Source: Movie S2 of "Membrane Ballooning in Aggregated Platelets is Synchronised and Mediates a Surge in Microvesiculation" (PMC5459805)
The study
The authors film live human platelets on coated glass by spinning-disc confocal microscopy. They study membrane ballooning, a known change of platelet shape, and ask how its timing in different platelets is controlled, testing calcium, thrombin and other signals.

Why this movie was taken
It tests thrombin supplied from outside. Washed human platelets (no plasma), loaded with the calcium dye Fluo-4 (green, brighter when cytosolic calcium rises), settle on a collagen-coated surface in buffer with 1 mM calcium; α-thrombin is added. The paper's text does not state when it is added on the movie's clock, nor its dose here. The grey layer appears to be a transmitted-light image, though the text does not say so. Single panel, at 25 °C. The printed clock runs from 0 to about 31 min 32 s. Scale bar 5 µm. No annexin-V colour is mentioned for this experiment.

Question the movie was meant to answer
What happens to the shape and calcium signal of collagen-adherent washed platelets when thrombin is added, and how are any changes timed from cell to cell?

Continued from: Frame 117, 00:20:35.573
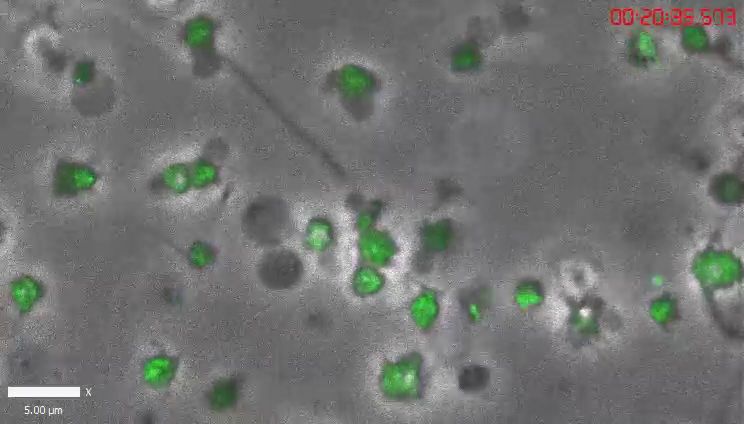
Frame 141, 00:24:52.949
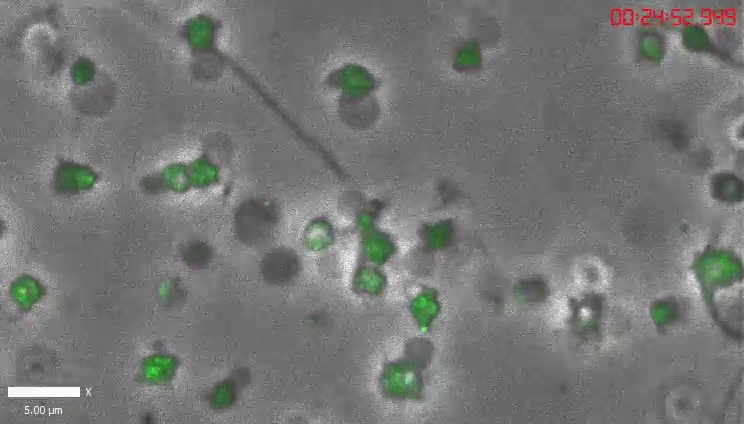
Balloon-like swelling is now well supported, because lobes are growing on several anchored platelets whose bodies stay in place. The top-centre lobe rounded and enlarged until about 23:36, then held at nearly 3 µm. The lower-centre platelet had an angular upper corner at 20:35; a smooth lobe is distinct there by 22:44 and about 2 µm wide now. The weakly labelled platelet at the bottom sprouted a lobe from about 21:00 that also nears 2 µm, without ever having shown a strong Fluo-4 rise. The left-hand paired cell and the lower-left platelet have smaller lobes emerging. Salt and water entry into membrane freed from its cortex would account for this. Fluo-4 stays in the bodies, probably because the lobes hold little or very dilute dye.

The small cell beside the detached-looking discs faded after 23:11. The spiking platelet gave weaker and weaker spikes, the last near 24:28, and is now dark without a lobe; pump-driven recovery, depleted stores or dye loss could explain this. A bright Fluo-4 bead has formed at the lower tip of the platelet below the central group, perhaps a microvesicle or a pinched protrusion.

The two discs have not grown further. The lobes' different start times suggest cell-by-cell control, even if thrombin reached all cells.

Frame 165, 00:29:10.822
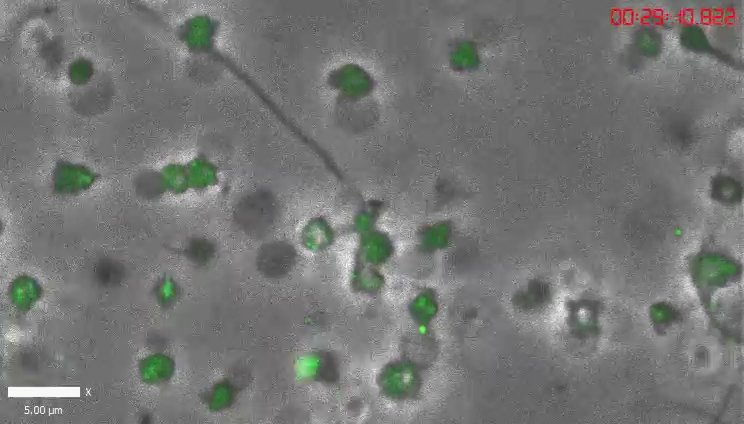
Ballooning is still progressing at different stages in neighbouring platelets. The lobe on the outer side of the paired left cells, small and irregular at 24:52, had rounded to about 2 µm by 27:01 and has widened only slightly since. The lower-centre platelet's lobe is now about 2.5 µm and paler. The top-centre and upper-left lobes are also paler and only a little larger. Water entry diluting the lobe contents would reduce contrast this way, though a focus shift could contribute. Two late starters join them: the lower-left platelet's lobe is now clear, and a platelet that landed near the upper right at about 12:40 shows a dark bulge from about 27 min. A faint disc beside the cell right of the central group may be another, but only its late appearance is visible.

A small platelet at lower left lost its signal by 25:44, was bright by 27:01, dimmed at 28:32 and brightened again, suggesting repeated release and clearance. The spiking platelet has stayed dark. The formerly bright cells continue a slow, shared decline, which looks more like bleaching or dye leakage than synchronous calcium recovery, whereas the weak elongated and near-top platelets hold their level.

The two isolated discs have not grown, and a new bright cell at the bottom has only just arrived.

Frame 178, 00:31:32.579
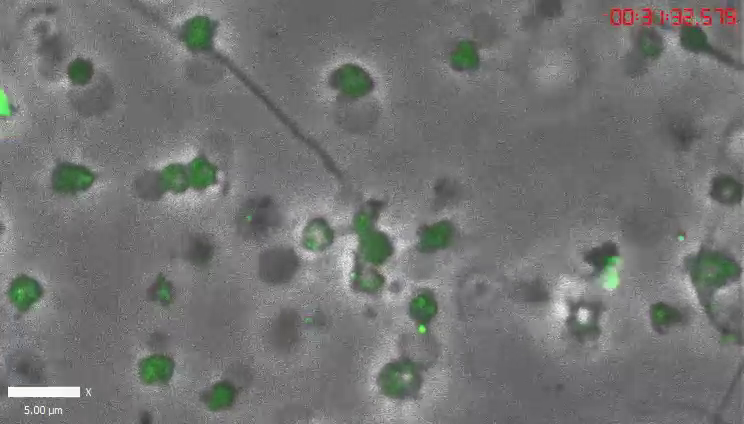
Most ballooned platelets have reached a plateau: the lobes on the top-left, top-centre, lower-centre and paired left cells keep nearly the same size, about 2–3 µm, while their bodies stay anchored and Fluo-4 positive. Water entry is probably now balanced by membrane limits or a dissipated ion gradient. The latest lobes, on the upper-right and lower-left platelets, are still extending, so the cells have not finished together. One isolated disc shows dark patches that shift within it while its outline holds near 3 µm, as they did earlier; granules moving inside a swollen platelet would explain this better than collapse.

The small lower-left platelet still fluctuates, almost losing its signal at 30:15, brightening by 31:06 and weakening again, consistent with repeated calcium release and clearance. The central cells remain positive but are several-fold dimmer than at 12:13, as other formerly bright cells are to varying degrees.

The faint disc beside the cell right of the central group had gone by 30:02, so it was probably a passing cell rather than a balloon. The bright arrival at the bottom also moved away without attaching.

Overall, lobes arose on individual platelets minutes apart, some long after a calcium rise and some without a strong one. This favours cell-specific timing, but with thrombin's arrival unmarked, the movie cannot establish that thrombin caused them.

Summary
Platelets landing on collagen normally signal through GPVI and α2β1, releasing stored calcium and opening calcium entry; added thrombin acts through PAR1 and PAR4. Here platelets started calcium rises individually: the central cell by 0:25, the top-centre and lower-right cells by 1:42, and the lower-centre cell after flickers by 2:47. From 5:34 to 6:00 many already active cells swept through; strongly positive cells rose from about 12 to 26, then fell to 14, and a few stuck. The bath was disturbed from 5:21. Together these make thrombin arrival plausible but unproven.

Smooth, Fluo-4-poor lobes then grew on about ten anchored platelets: from about 11 min on the top-left cell, as its Fluo-4 collapsed, and about 12 min on the near-top cell; near 17–18 min on the upper-left, top-centre and right-hand paired cells; from about 21 min on the lower-centre and bottom cells; and from about 24–27 min on the lower-left and upper-right cells. Each grew over minutes; most reached 2–3 µm and plateaued. Salt and water entry is known to drive such ballooning on collagen (PMC6012506).

By 31:20 most formerly bright cells had fallen to roughly 20–50% of their 12:13 signal. The decline was shared and smooth, so bleaching or leakage is likely. The weak elongated and near-top platelets kept their level.

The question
The movie answers this partly. Anchored platelets show sustained, fluctuating or spiking calcium, angular actin-driven shapes, and in about half of them later balloon-like lobes. Timing differs from cell to cell: the frames at 0:00 and 2:47 show separate calcium rises, and lobe onsets span about 11 to 27 min. In the top-centre and lower-centre cells, high calcium preceded the lobe by roughly 17–19 min; in the top-left cell by only about 5–6 min.

Thrombin's effect is not resolved. Its addition is unmarked, there is no collagen-only control, and collagen alone can cause ballooning (PMC6012506). Without annexin-V or a membrane label, the lobes remain probable rather than proven balloons.

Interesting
1. Bright Fluo-4 did not predict a lobe. The far-left platelet stayed positive throughout without one, while the near-top and bottom platelets ballooned with only weak signal. One platelet spiked repeatedly from 9:14 to about 24:30, then went dark and never grew a lobe. In other work, procoagulant conversion accompanies a switch from spikes to sustained calcium (PMC8608364). Sustained calcium alone may be insufficient, with cortex breakdown or ion entry limiting. Fairly sure of the observation, unsure of the cause. Test with a ratiometric dye, calpain or channel inhibitors, and membrane and actin labels.

2. Each clear lobe sits on one side of its platelet, while Fluo-4 stays in the body. Membrane may detach at one weak spot, with dilution or a barrier making the lobe dark. In the paper's other movies, swollen envelopes and rounded lobes carry Fluo-4, some of it faint, so the overlay here could hide a weak signal. Moderately sure. Test with z-stacks, a membrane dye and a volume dye.

3. Long thin strands, one running from the upper-left platelet toward the central group, are faintly present in the first two minutes, as is the curved one at far right. That favours collagen fibres on which platelets settle over fibrin made later by thrombin. Moderately sure. Test with collagen and fibrin labels, and hirudin.

